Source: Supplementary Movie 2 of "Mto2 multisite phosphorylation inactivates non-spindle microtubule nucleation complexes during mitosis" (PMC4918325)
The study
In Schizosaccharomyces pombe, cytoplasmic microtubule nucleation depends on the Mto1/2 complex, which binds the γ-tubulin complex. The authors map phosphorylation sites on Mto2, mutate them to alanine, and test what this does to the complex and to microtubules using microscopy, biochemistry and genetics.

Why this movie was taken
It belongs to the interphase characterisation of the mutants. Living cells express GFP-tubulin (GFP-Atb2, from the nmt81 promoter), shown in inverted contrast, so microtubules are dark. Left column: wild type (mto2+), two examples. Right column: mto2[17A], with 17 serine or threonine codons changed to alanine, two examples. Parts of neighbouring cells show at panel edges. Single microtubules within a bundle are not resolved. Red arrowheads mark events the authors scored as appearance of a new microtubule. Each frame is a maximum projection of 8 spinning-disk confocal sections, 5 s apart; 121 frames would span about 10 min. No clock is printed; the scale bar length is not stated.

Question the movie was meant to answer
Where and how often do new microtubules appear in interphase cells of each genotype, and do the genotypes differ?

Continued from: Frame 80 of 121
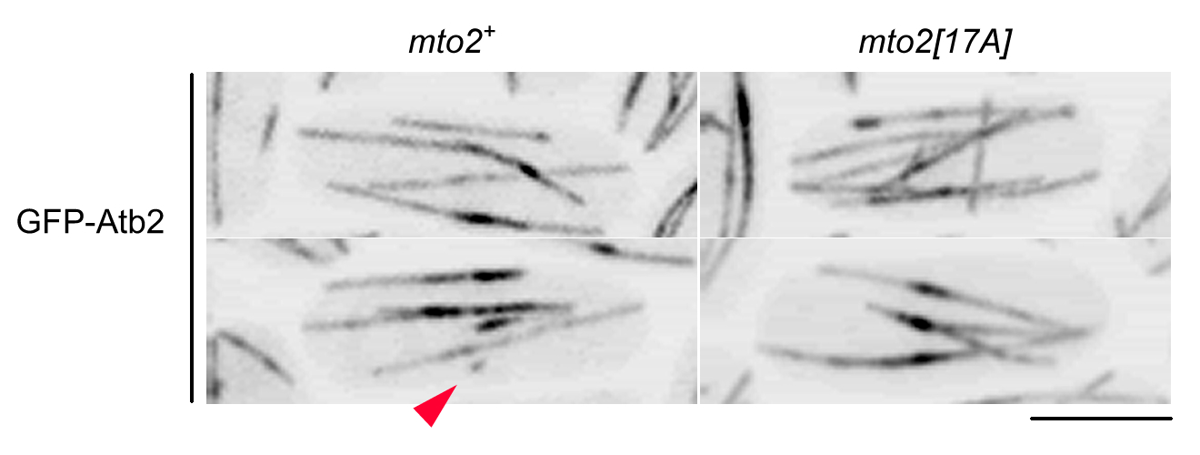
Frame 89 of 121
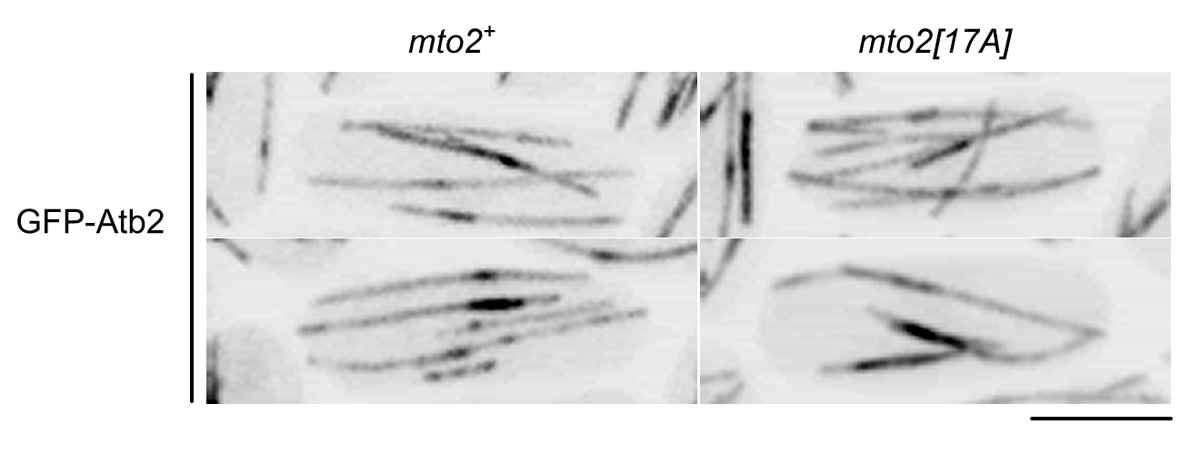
The newly scored microtubule in the lower wild-type cell becomes established: within about 10–15 s its dot extends into a short, steep rod ending near the faint oblique microtubule, then it lengthens while turning almost parallel to that neighbour. Growth supports true nucleation over an inert fragment. The turn could reflect motor- or crosslinker-driven alignment (Klp2 and Ase1 do this in other work), but a gap remains, so bundling is not shown.

In the same cell, the top bundle steadily regrows an arm past its dark end, and the middle bundle loses one, then begins replacing it. A faint strand also appears beside the short dark rod within about 15 s, probably splayed from the middle bundle.

Upper wild-type arms retreat from one cell tip while the faint third bundle extends towards it. In the lower mto2[17A] cell, the lowest bundle loses its tip-directed arm within about 15 s, as the top bundle's arm reaches and bends at that tip. The tally stays at five to two.

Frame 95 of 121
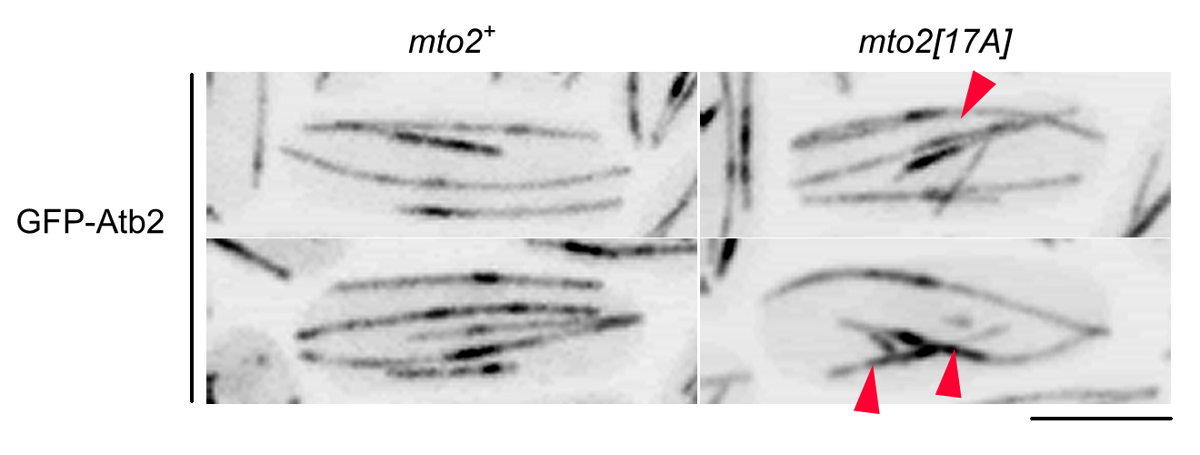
The mto2[17A] cells gain three more scored microtubules in these 30 s, taking my tally to eight mutant events against two wild-type. In the lower mutant cell, two appear within 5 s of each other along the lowest bundle. One starts as a dot beside it and becomes a short, steep branch within about 15 s; the other emerges as a faint oblique strand near where the dark bundles meet, then looks detached. Both fit nucleation by Mto1/2 and γ-tubulin on existing microtubules, although the crowding leaves splaying possible. The upper mutant event, beside the top bundle, has only just been marked and is not yet distinct.

Wild-type cells again remodel existing polymer: the upper cell's second bundle loses one arm back to its dark segment within about 15–20 s, while the lower cell's middle bundle rebuilds an arm. The lower cell's marked microtubule lengthens at both ends and gains a dark spot with a thinner arm on either side. A second microtubule may have joined it, making a young bundle. It lies along its neighbour without clearly merging; the strands meeting at the cell tip are that neighbour and the middle bundle. More frequent appearance in the mutant looks likelier, still from two cells each.

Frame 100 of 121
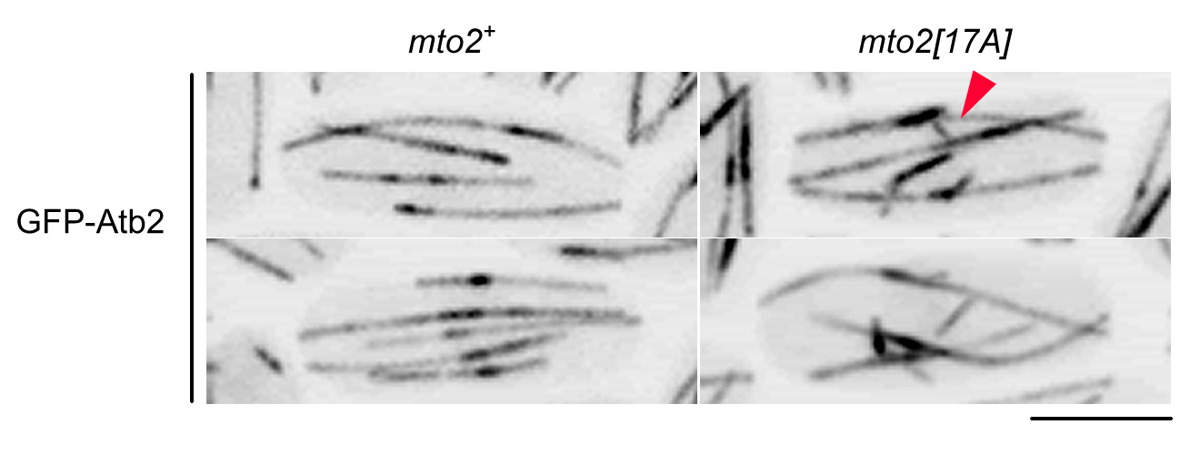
The three newly scored mto2[17A] microtubules gain clearer identities, supporting real appearance rather than brief splaying, though splaying is not excluded. In the upper mutant cell, the latest one becomes a short oblique strand beside the dark segment of the top bundle within about 20 s, fitting nucleation on existing polymer. In the lower mutant cell, the steep branch contracts to a compact dark spot and reopens, probably tilting through depth, and the detached oblique strand lengthens. A dot beside that strand becomes an oblique rod, and a short arm emerges on the other side of the lowest bundle, both without arrowheads; tilting or release could explain them as well as nucleation.

The older steep rod in the upper mutant cell shrinks from both ends over about 25 s, leaving a short stub at the lower bundle, so mutant microtubules still undergo catastrophe.

In wild type, loss again leaves dark segments intact: the upper cell's third bundle shortens at both ends, and the lower cell's top bundle steadily loses one arm. Below, the oblique bundle's arm withdraws from the cell tip within about 15 s, while the marked microtubule beside it keeps lengthening with its dark spot intact. The tally stays at eight to two.

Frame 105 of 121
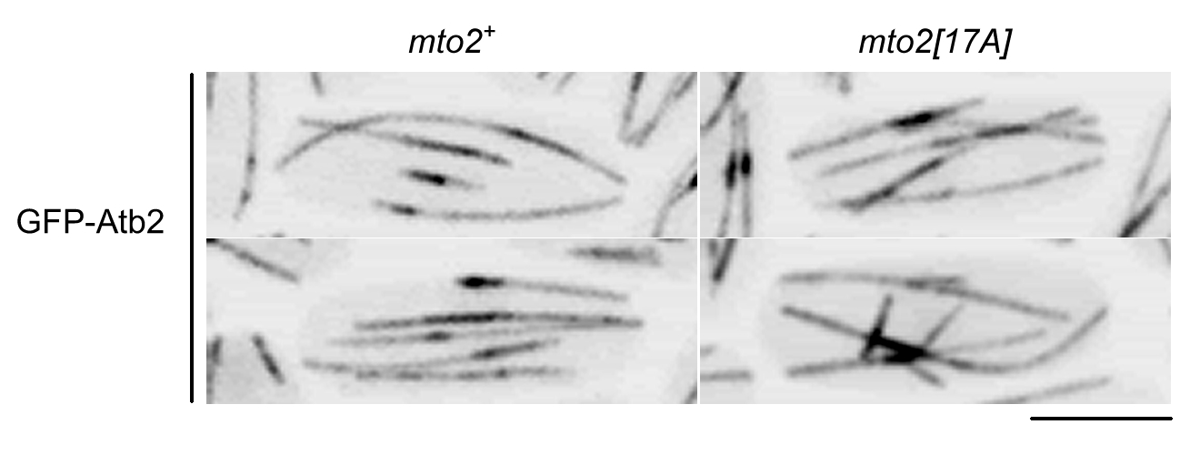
The newly scored mto2[17A] microtubules now diverge: one lengthens while another loses its separate identity. In the lower mutant cell, the steep branch on the lowest bundle extends steadily from a stub to a rod over about 25 s. Polymerisation fits the continued lengthening, although it starts from a compact dark spot, so tilting into the image plane probably contributes early on. A neighbouring arm meanwhile extends toward the cell tip. In the upper mutant cell, the marked strand swings toward the top bundle and stops being distinct within about 15 s, while an arm appears beyond that bundle's dark segment. Alignment with the bundle is likely, though depolymerisation plus unrelated growth would look similar. The older stub at the lower bundle also fades.

Wild-type overlaps again outlast their arms: the third bundle in the upper cell shrinks almost to its dark segment, and the top bundle in the lower cell loses one arm while keeping the other. In the upper cell, the lowest bundle sends a short arm past its dark end, unmarked and possibly regrowth. The tally stays at eight to two.

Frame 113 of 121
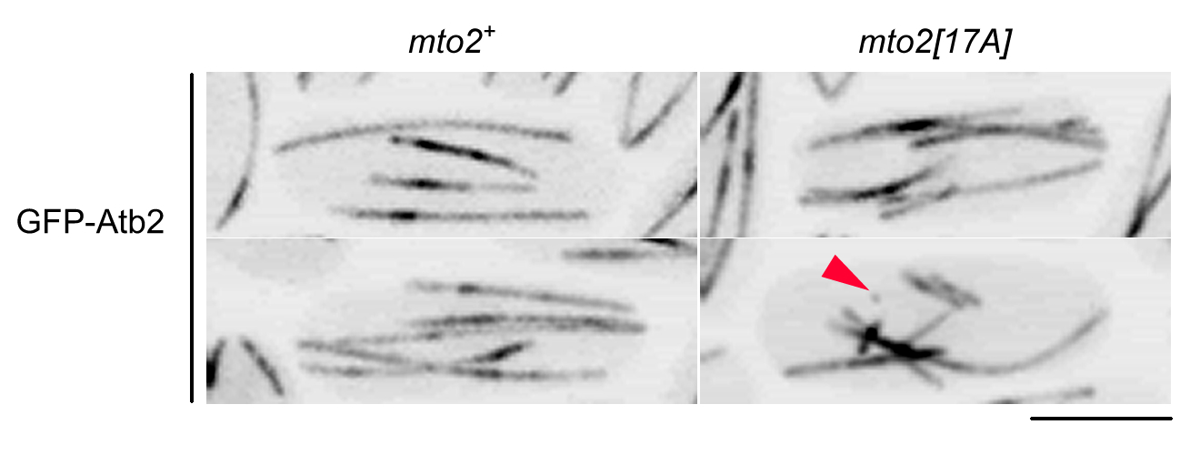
The lower mto2[17A] cell gains another scored microtubule, taking my tally to nine mutant events against two wild-type. It begins as a faint dot in cytoplasm, not touching a visible bundle, and is still barely a dot 10 s after being marked. Nucleation in the cytoplasm or on the unlabelled nuclear envelope is plausible. However, it lies close to where the tip of the steep marked branch had been, and that branch shortened within about 10 s as the dot appeared, so a leftover fragment is not excluded.

The same cell loses polymer at once elsewhere: the top bundle retreats at both ends over about 30 s, and an oblique arm withdraws abruptly from the tip. Frequent appearance therefore need not mean more total polymer.

In wild type, regrowth comes from existing bundles. The upper cell's third bundle, nearly reduced to its dark segment, rebuilds both arms, and the lower cell's top bundle extends past its dark end. This fits rescue near overlaps, although unscored nucleation there would look similar.

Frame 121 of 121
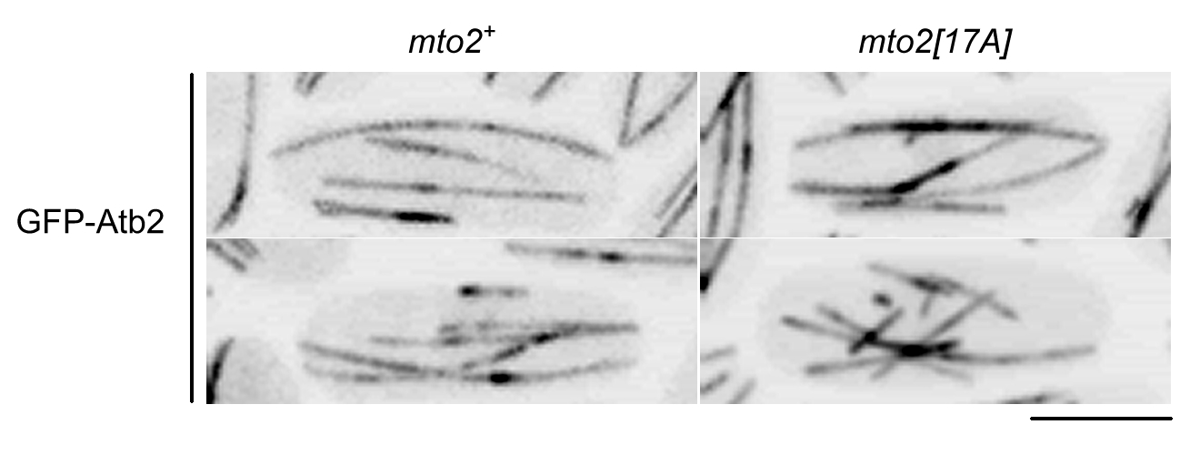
The lower mto2[17A] cell gains one more scored microtubule, making my final tally ten mutant events to two wild-type. It appears as a faint speck close to a faint oblique microtubule but clear of the dark bundles, then lengthens within about 20 s into a steep rod that meets the upper bundle's dark segment, fitting polymerisation. The earlier cytoplasmic dot darkens but stays compact, possibly because it points along depth; this argues against an inert leftover fragment. The steep branch beside it, which had shortened, regrows. In the upper mutant cell, the oblique bundle gains an arm between existing strands within about 10 s, more likely by reorientation than nucleation.

Wild-type bundles keep turning over: the lower cell's top bundle abruptly loses most of both arms, and the upper cell's lowest bundle loses one, yet dark segments remain.

Overall, appearance seems more frequent in the mutant, both along bundles and in apparently open cytoplasm. Mto2 phosphorylation probably restrains Mto1/2-dependent nucleation in interphase, but two cells per genotype cannot establish that.

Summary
Interphase fission yeast maintain a few long microtubule bundles by replacing polymer that is continually lost. Throughout these 10 min, plus ends in both genotypes grew, retreated and often regrew, while dark segments, probably crosslinked overlaps, mostly outlasted their arms and sometimes shifted along the cell. Pivoting and splaying also rearranged existing polymer, especially in lower wild type. The authors marked one new microtubule in each wild-type cell: on a bundle at about 60 s, and beside an oblique microtubule at about 375 s. In mto2[17A], marks began at about 80 s, 150 s, 205 s (three together), 445 s (two), 470 s, 550 s and 570 s. Some grew into steep rods; the first vanished by 170 s and another by 375 s. The second wild-type microtubule instead grew at both ends and came to resemble a young bundle. Frequent appearance did not obviously add total polymer, since mutant bundles also shortened. From other work, Mto1/2 activates γ-tubulin complexes (PMC3989768); the movie shows tubulin only, so nucleation itself is inferred.

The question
Partly answered. My tally is ten marked appearances in mto2[17A] (three in the upper cell, seven in the lower) against two in wild type, one per cell. Both wild-type events lay on or beside existing microtubules (frames 14, 80). Mutant events arose beside bundles or their ends (20, 35, 45, 95) and, in the lower cell, in apparently open cytoplasm (45, 113, 121), though two of these lay close to a faint strand. The unlabelled nuclear envelope could be another site. More frequent appearance fits Mto2 phosphorylation restraining nucleation. In other work, lowering Mto2 phosphorylation by impairing the Orb6 pathway increased Mto1–Mto2 binding and microtubule number (PMC10914512). However, two cells per genotype, crowding, projection and reliance on the authors' arrowheads leave rates and sites unsettled. Nucleation on existing microtubules is hard to count (PMC3989768), so events hidden in aligned wild-type bundles could be missed. Phosphorylation was not measured.

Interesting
1. Several new mto2[17A] microtubules stayed steep and crossed bundles without aligning (frames 50–65). Nucleation clear of bundles, or crosslinking that lags behind nucleation, could explain this. Confidence is moderate for the angles, low for the cause. Test by imaging Ase1 and Klp2 with tubulin, and by measuring angles in many cells.

2. The steep rod in the upper mutant cell lost its lower part, then regrew (frames 65–72), with no dark overlap evident on it. Rescue may occur outside overlaps, although tilting or a hidden partner could mimic it. Confidence is low to moderate. Test with faster volumetric imaging and labelled CLASP and EB1 (Mal3).

3. In the lower mutant cell, marks came in two pairs, at about 205 s and 445 s, with none between. Nucleation might come in bursts, perhaps as tubulin is freed or complexes are activated together. A third mark at 205 s was in the other cell, which cannot share that tubulin pool, so coincidence or the timing of annotation may explain part of the clustering. Confidence is low. Test event intervals against a random model in many cells, with labelled Mto1/2 and γ-tubulin complex.

